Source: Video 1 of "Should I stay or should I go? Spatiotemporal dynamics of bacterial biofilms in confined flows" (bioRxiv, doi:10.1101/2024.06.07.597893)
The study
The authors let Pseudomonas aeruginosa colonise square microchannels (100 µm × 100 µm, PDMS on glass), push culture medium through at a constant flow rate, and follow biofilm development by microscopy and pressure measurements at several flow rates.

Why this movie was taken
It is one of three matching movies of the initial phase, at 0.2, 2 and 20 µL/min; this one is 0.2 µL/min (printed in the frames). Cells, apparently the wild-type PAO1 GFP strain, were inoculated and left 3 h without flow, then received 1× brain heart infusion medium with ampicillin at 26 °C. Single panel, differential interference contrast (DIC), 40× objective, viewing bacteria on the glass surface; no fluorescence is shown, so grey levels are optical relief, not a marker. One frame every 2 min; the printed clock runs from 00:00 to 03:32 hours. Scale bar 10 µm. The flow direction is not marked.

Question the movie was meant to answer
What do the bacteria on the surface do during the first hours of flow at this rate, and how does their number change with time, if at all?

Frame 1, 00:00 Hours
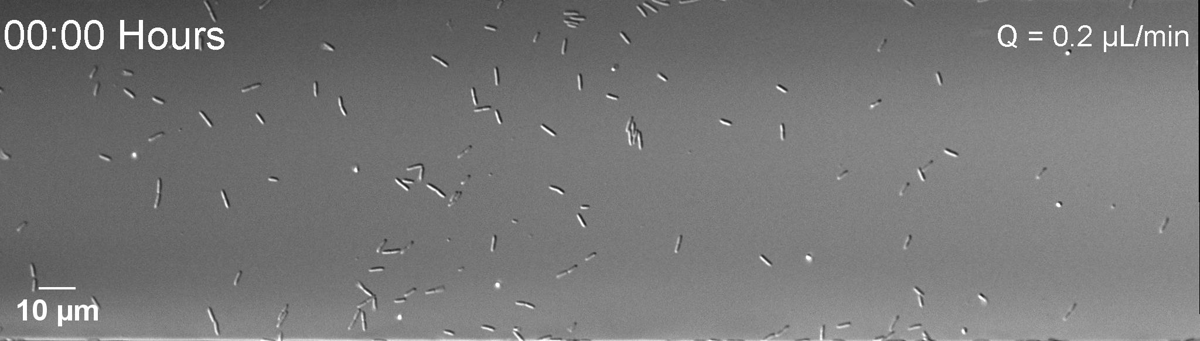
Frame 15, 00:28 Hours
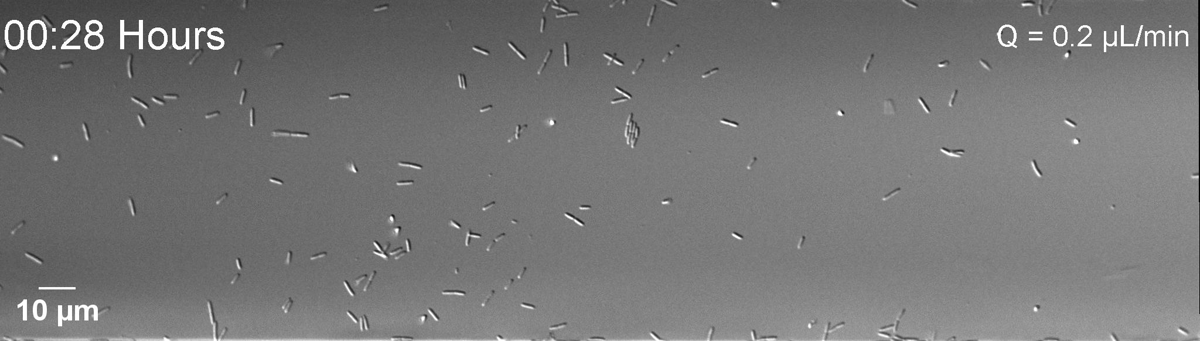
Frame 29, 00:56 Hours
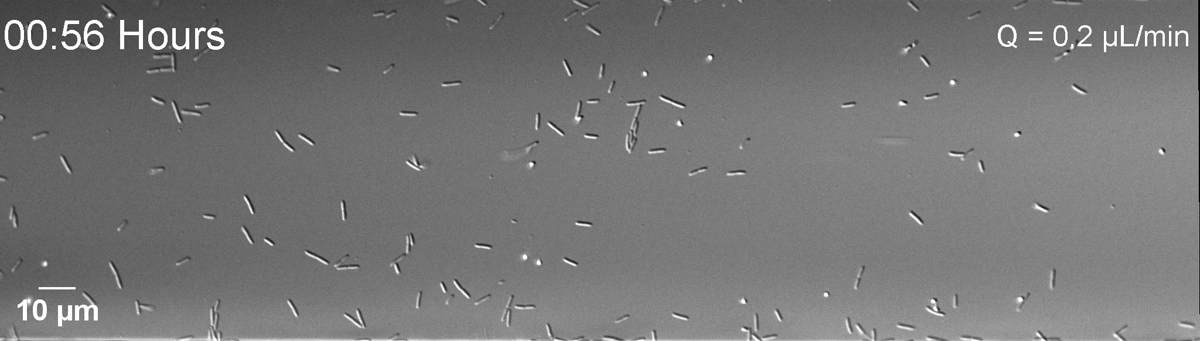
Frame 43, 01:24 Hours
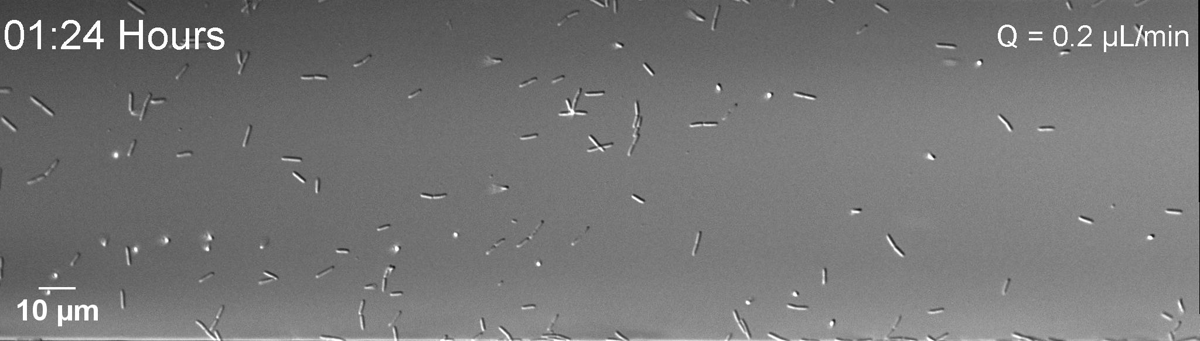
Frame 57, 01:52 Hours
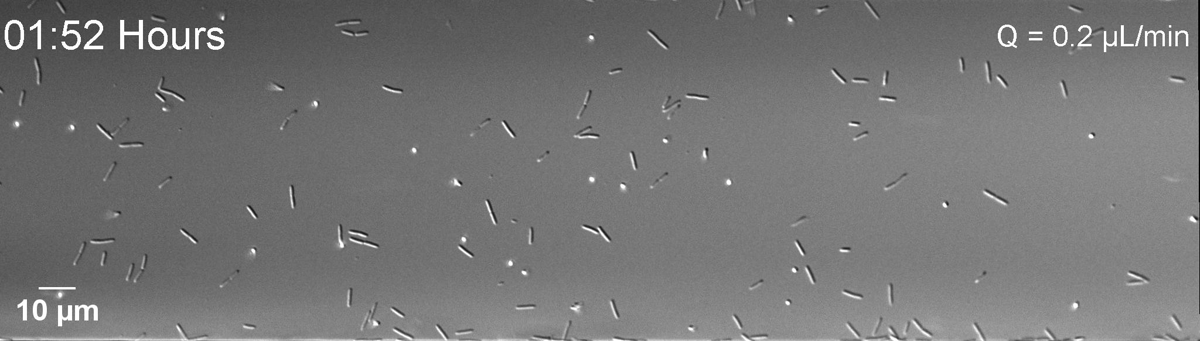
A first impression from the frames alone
The surface population becomes more mobile with time instead of settling. Seen: measured for the notes, about 45% of isolated rods have a nearby match in the next frame in the first third, but about 26% in the last third (chance about 3%). Matched rods also move about twice as far. Rising density should make matching easier, so crowding does not readily explain the fall. Established: longer surface residence usually raises cAMP and c-di-GMP and favours commitment. Inference: several hours after inoculation these cells are in a motile exploratory state, perhaps because surface sensing first raises pilus activity, or because the shift to fresh rich medium keeps c-di-GMP low. Weaker adhesion or faster replacement by newcomers could give part of the same result.

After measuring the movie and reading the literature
Surface bacteria settle less over first hours
In one filmed field at each of three flow rates, bacteria on glass stayed in place less and less over the first 3.5 hours, and at the slowest flow this is partly because the few cells stuck at the start came loose, often around their own division, and were not replaced.

The cause cannot be settled here: crawling, release and arrival are not separable at 2-min intervals, and there is no pilus mutant, reporter or replicate field.

Bacteria left on glass for 3 h without flow might be expected to commit gradually. In 3 of 3 DIC movies they do the reverse. In main, isolated rods unmoved after 2 min fall from 0.20 to 0.06 between first and last third, and those with any object within 4.3 um, corrected for chance, from 0.73 to 0.52. A segmentation-free correlation falls from 0.35 to 0.10, and registration and contrast controls do not explain it. Matched steps lengthen 1.6-fold, not twofold, and chance matching inflates even that. The observation stands. At 2 and 20 uL/min unmoved rods fall from 0.17 to 0.04 and 0.25 to 0.09, so slow flow is not required.

'The population becomes more mobile' is only partly right. In main, rods immobile for at least 10 min fall from about six to one per frame. Of 8 such rods present in frame 1, about 6 had left or shifted by frame 56, and 5 constricted and then lost one or both daughters; one left without visible division. Beyond about 4 um the match curve is flat, so missing late cells are not merely slightly farther off. A draining stuck pool, plus lower persistence of the rest, fits best at 0.2 uL/min.

Several results limit this. Masking long-occupied sites in every block leaves a fall in all three movies (0.129 to 0.069; 0.210 to 0.110; 0.222 to 0.173), and the area of such sites shrinks only in main, rising at 20 uL/min. The stuck pool at 2 uL/min is small and uneven. Longer stuck rods lose one half more often in main (25% versus 0-6%) but not at the other rates, and some daughters at 20 uL/min stay side by side. Division is thus a likely contributor at 0.2 uL/min, not a general cause. Resumed growth, pilus activity and low c-di-GMP are inference.

The paper plots only cell number and doubling time for this experiment (Fig 4) and names motility and attachment/detachment without measuring them; the supplement adds nothing. Sessile and explorer lineages and one-daughter departure are known (PMC6615863, PMC7042694, PMC10259483). What is left is the direction with time, against PAO1 'committing quickly'. I class it as a new case of a known kind.

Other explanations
1. Remaining cells crawl faster (sole cause 15%, contributor 60%). For: symmetric masking leaves a fall in 3 of 3 movies; the share of chance-corrected 4.3-um matches lying within 1.1 um drops from 0.58 to 0.32 in main. Against as sole cause: beyond ~4 um the match curve is flat (early 0.65 to 0.69, late 0.42 to 0.44 between 6.5 and 13 um), so unmatched late cells are not just a little farther away.
2. Faster detachment and replacement (contributor 60%, not separable at 2 min). For: isolated rods with no object nearby rise from 0.27 to 0.48 in main. Against as sole cause: the unmoved fraction also falls at 20 uL/min, where end-on cells are few.
3. Crowding, linking, upright cells as main cause (10%): isolation gate, any-object matching and image correlation keep the fall. Dislodging by neighbour contact is untested.
4. Drift, focus, contrast (<3%): a check.
5. Shear releasing weak cells (10%): similar fall over a 100-fold range of flow argues against shear alone.
6. Division producing mobile daughters as general cause (15%): 5 of 8 strips in main for; statistics at 2 and 20 uL/min against.
7. Accumulating light effect (5-10%): untested; cells keep growing and dividing.

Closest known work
Nearest: PMC6615863 (Armbruster 2019, passages opened): PAO1 on surfaces splits into low-c-di-GMP explorers and high-c-di-GMP sessile founders; motility and one-daughter departure correlate by family. Same: mixed stuck and mobile cells, daughters leaving at division. Left as new: a net fall of in-place persistence with time over the first 3.5 h, at three flow rates.
PMC7042694 (Lee 2020, passages opened): divide-detach lineages, one-legged divisions; PAO1 described as committing quickly. Differs: persistence falls with time here.
PMC10259483 (eLife 2023, passages opened): PAO1; about 35% of bacteria detach, second daughter sometimes leaves, linked to Laventie 2019 (not opened). Differs: compares stiffness; its model takes velocity as characteristic and t0 as constant.
PMC5385500 (passages opened): says pilus number and activity rise as cells sense the surface, which predicts the direction; no such time course in passages read.
PMC5515259 (abstract only): nutrients change pilus motility; extra nutrients favour clustering, the opposite direction.
PMC8291582 (passages opened): twitching speed versus polymer; no matching time trend in passages read.

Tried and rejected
Jitter and contrast loss: rejected. Crowding, linked and upright cells: isolation and any-object matching do not abolish the fall. First-third site mask: flattens main (0.136 to 0.092), still falls at 2 uL/min (0.189 to 0.132) and even reverses at 20 uL/min (0.187 to 0.286), but selects on the outcome, so I rely on the symmetric mask, where a fall remains in 3 of 3. Division as general release trigger: supported in main only. Release rate of >=10-min stayers (0.075 to 0.36 in main): late values rest on about one rod per frame and are not used as a claim. Absence elsewhere as a control failed: present at all three flow rates. Ten searches found no time course of a falling immobile fraction; only the open PMC part was reachable.

